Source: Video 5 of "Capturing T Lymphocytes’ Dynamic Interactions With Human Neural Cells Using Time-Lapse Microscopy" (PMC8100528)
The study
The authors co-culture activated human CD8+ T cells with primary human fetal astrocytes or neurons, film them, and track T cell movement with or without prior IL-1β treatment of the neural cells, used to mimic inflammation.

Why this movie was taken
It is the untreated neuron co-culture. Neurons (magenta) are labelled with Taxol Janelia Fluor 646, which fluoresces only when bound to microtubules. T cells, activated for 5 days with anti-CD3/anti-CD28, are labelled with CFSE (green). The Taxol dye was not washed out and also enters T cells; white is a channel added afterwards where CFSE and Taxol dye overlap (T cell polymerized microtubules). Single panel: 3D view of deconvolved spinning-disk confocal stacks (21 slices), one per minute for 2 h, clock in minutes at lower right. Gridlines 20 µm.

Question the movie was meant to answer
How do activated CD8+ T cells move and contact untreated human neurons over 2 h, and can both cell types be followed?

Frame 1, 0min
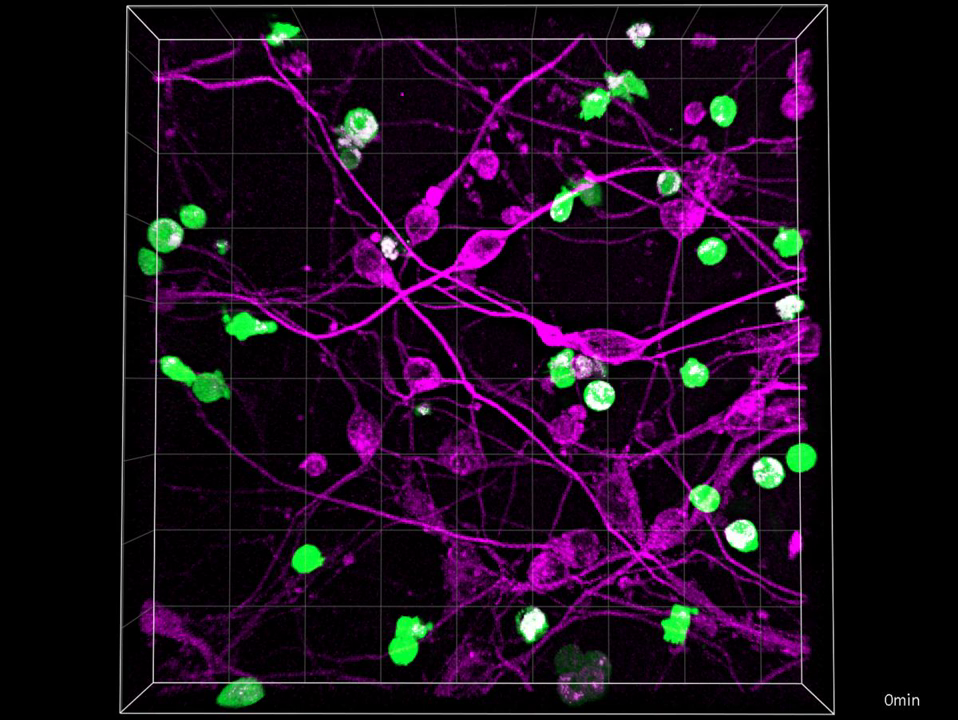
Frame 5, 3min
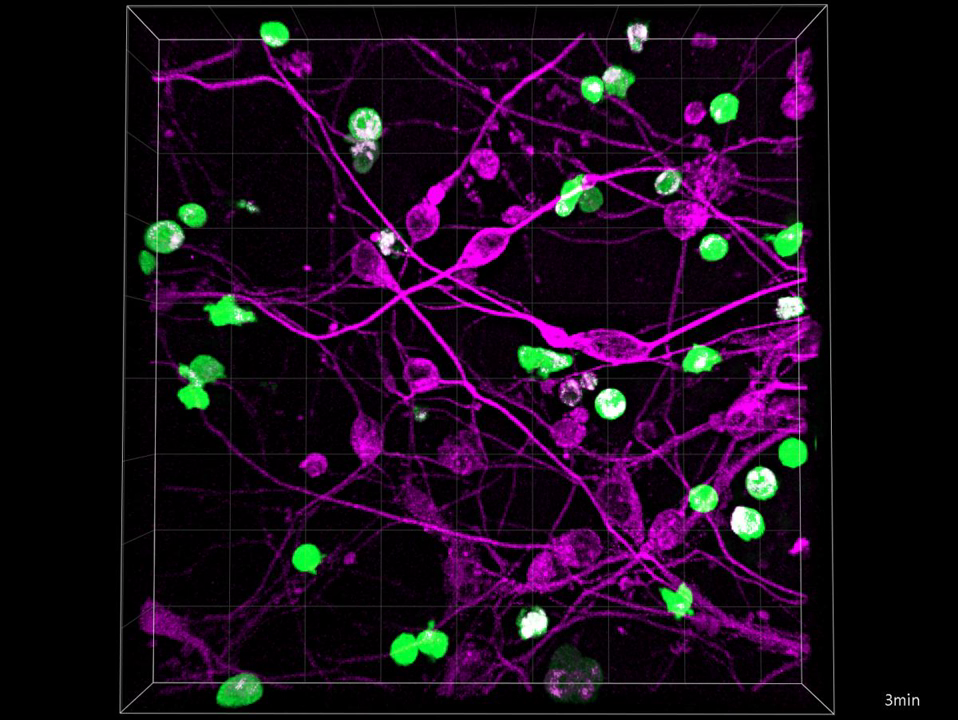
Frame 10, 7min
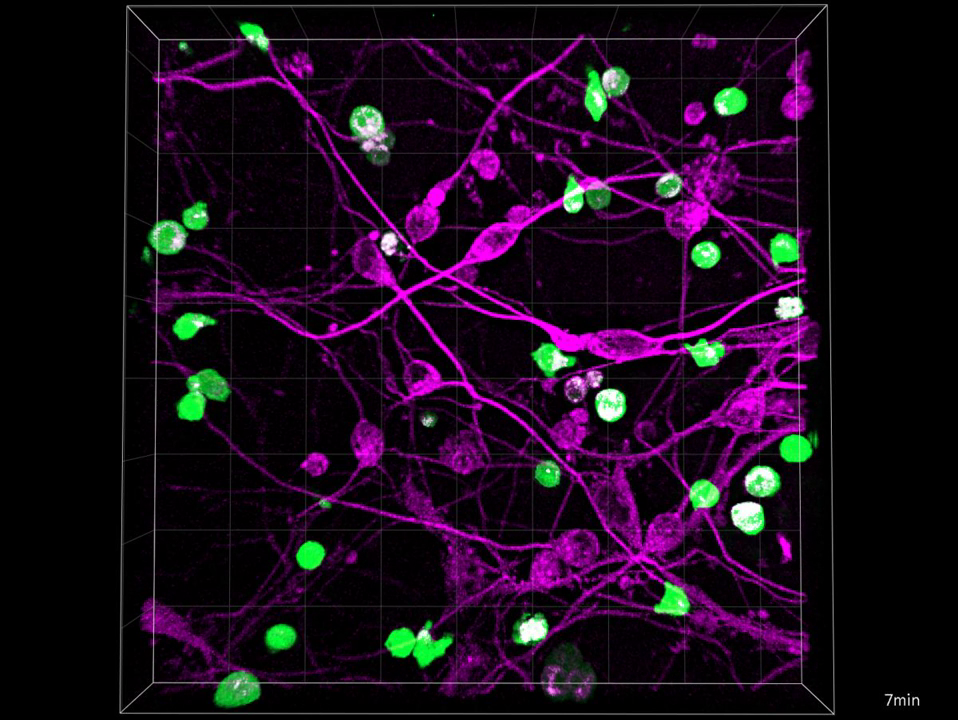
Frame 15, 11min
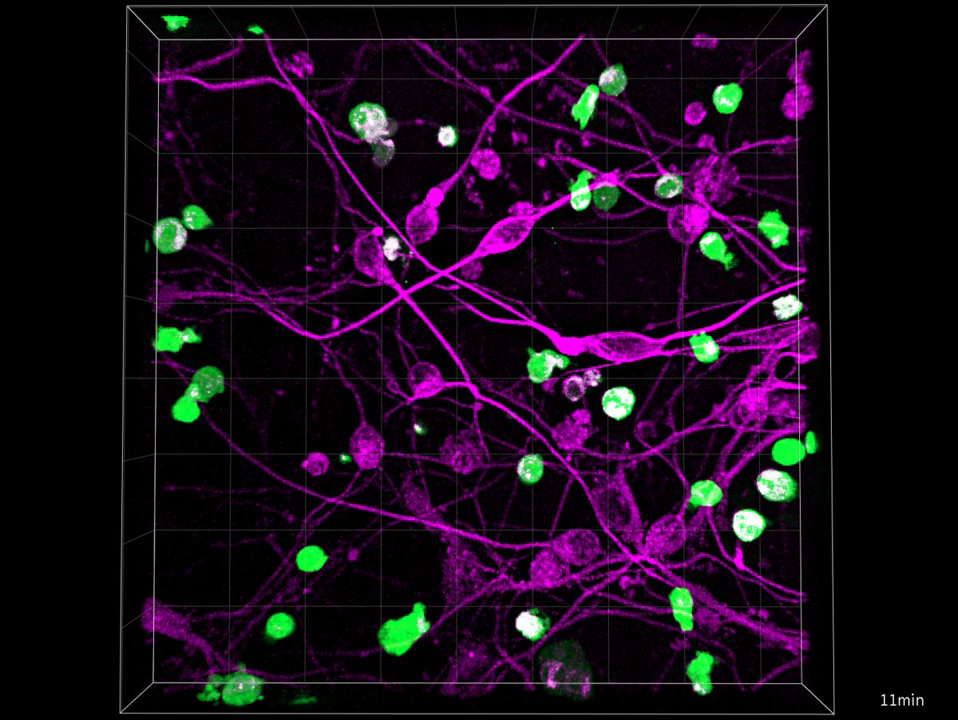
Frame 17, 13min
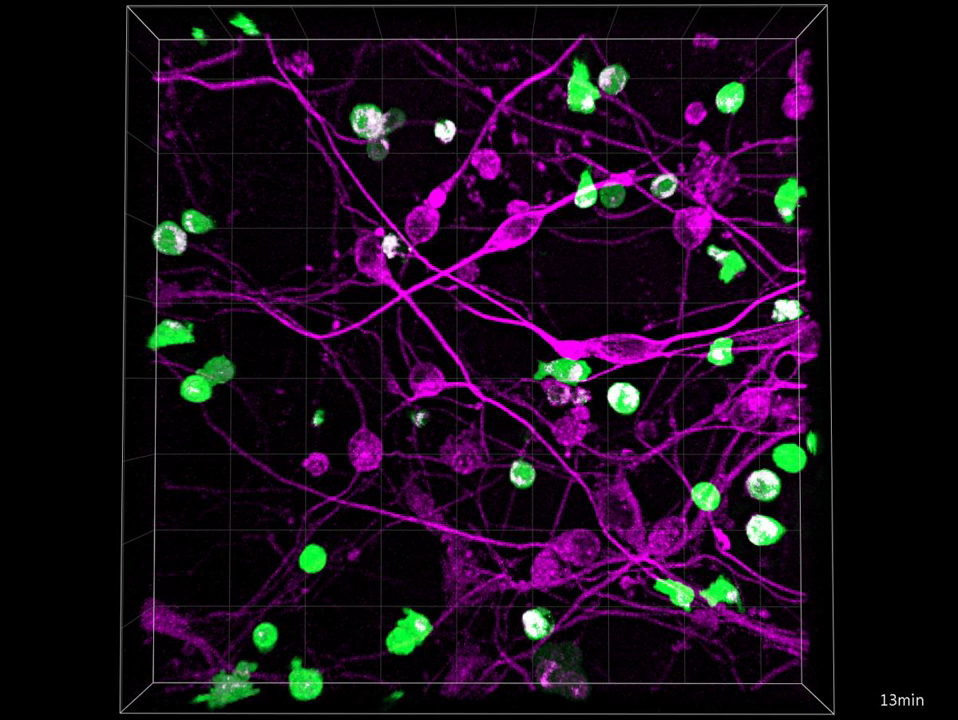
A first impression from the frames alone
Neuronal soma translocation with polarized gain and loss of microtubule signal, then kinking of the rear process. Seen: the soma slides about 20 µm by 37 min and then nearly stops, becoming more compact. The process ahead becomes a straighter, brighter line toward the right, while the process behind fades to about half its starting signal beyond the crossing and turns thin and wavy near the crossing at 117–120 min. Neighbouring neurites keep their signal. Established: migrating young neurons move the nucleus and soma along a leading process and can withdraw the rear. Inference: microtubules may be shifted from rear to front even in the presence of Taxol dye. The kink comes more than an hour after the stall, so tension seems to be lost later than movement, which leaves late rear detachment or local degeneration as alternatives.

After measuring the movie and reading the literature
One neuron moves while its rear process fades
One cultured human neuron slid about 30 µm along its own process, mostly within the first hour, while a swelling and thick shaft advanced ahead of it and the process behind lost about half or more of its microtubule-dye signal and later went slack.

Not tested, and not testable here: whether microtubules physically travel from rear to front, whether Taxol dye or T cells matter, and whether the rear is degenerating. Everything below concerns one neuron in one movie; two other movies checked by eye show no second case.

The neuron does migrate. Its cell body moves about 23 µm by 36 min and 31 µm in all, against about 2 µm of field drift. It slows from about 37 min and is nearly still from about 55 min, so the reader's stop is somewhat early. The outline becomes smaller.

The close-ups add a leading step. A swollen, fork-like tip runs ahead on a thin neurite, and the thick bright shaft behind it advances about 26 µm between 10 and 25 min, before the soma slows. Two of three front sections brighten; the third lies over an existing bright structure. Tip first and soma later is the known order of neuronal migration.

The rear loses half or more of its signal in 7 of 7 sections. Of seven readable neighbouring neurites, six keep theirs and one falls to 0.71-0.78 without any travelling soma; several dip and recover. The rear remains continuous. Depth loss and bleaching are therefore unlikely, but fading is not unique to this cell. After the soma is still, fading continues in 3 of 3 sections near the soma but in only 1 of 4 farther back, where other neurites overlap.

Transport from rear to front remains an inference. My first argument against it, that the front was complete by 35 min, was wrong: the far front brightens again after 75 min. Yet the dye does not reveal where polymer came from, the display is saturated, and separate loss and assembly would look the same.

The slackening at 117-120 min is sudden: path/chord goes from 1.01-1.02 to 1.11, with no field jump. Smaller bends near the left crossing appear from about 80-96 min, so tension was not intact until the end. A similar kink forms in Video_6 where a T cell crosses a neurite, with no migrating soma. The kink may be unrelated to migration.

The source paper studies T cells. Figures 1 and 2, the supplement text and Supplementary Figure 2 do not report neuron movement. The nearest paper opened, PMC4245908, filmed forward microtubule movement with the soma in GnRH neurons; PMC3062553 treats rear release. What remains new is small: a two-hour record of one fading rear process in a human neuron.

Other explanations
1. Rear left the imaged depth: about 0.07. For: only a 3D rendering is available. Against: gradual, continuous process; neurites crossing it keep or gain signal.
2. Bleaching or display scaling: about 0.03. For: total magenta dips 10% by 30 min. Against: it recovers, the rear does not.
3. Front brightening is another neurite aligning: about 0.1. Against: an advancing swelling is seen. Whether the thin neurite under it belongs to this cell is unknown, and x=700 shows no net gain.
4. Rear degeneration: about 0.15. For: thin, wavy, fading. Against: no beading or clear gap by 120 min.
5. T cells on the leading process stop or guide the soma: about 0.1. For: the gap to one T cell closes from about 12 to 0 µm by 30 min, before slowing. Against: the soma goes on roughly 10 µm after that; one event.
6. Kink imposed from outside rather than rear detachment: about 0.3. For: the crossing neurites shift sideways, the small round body at the kink moves in the same minutes, bends start earlier, and a kink in Video_6 forms where a T cell crosses. Against: no T cell lies at the kink in frames 144-151.

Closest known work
PMC4245908 (opened by passages): in migrating GnRH neurons labelled with TubulinTracker Green, leading-process microtubules move forward with the soma and back toward the nucleus on stalling. Same: live dye-labelled microtubules with soma travel and forward change in front. Differs: GnRH neurons, 20 min films; passages read do not follow a trailing process; here the front stays bright after the stall. Left as new: only the 2 h record of a persisting rear process fading, in one human cell.
PMC3062553 (opened by passages): rear release and trailing-process retraction in soma translocation; no live microtubule signal of a persisting rear.
PMC9960285 (opened by passages): CD8 T cells on mouse cortical neurons; no neuron migration in passages read.
PMC11790904 (opening only): leading-process extension raises membrane tension, then soma moves; same order.
PMC5544698 (opening only): bulk forward microtubule movement in elongating neurites; no soma migration.
Ten searches at most were allowed; those run gave nothing closer, which is not proof of absence.

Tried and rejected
My first draft said that the front was finished by 35 min and used that against rear-to-front transport; x=770 rises again after 75 min, so that argument is withdrawn. It also said that slack came only at the end; bends are visible from about 80-96 min, so that is narrowed. First soma segmentation filled a neurite-enclosed loop and was redone. Field-wide skeleton ratios (11% of other neurite pixels below the rear's 0.58) mixed fading with neurites that moved out of the window; replaced by tracked sections. The path tracker slipped left of the crossing late on, so its late values there are not used. Frame 1's path/chord of 1.05 is the soma in the window, not a kink. Field jumps and duplicates excluded.

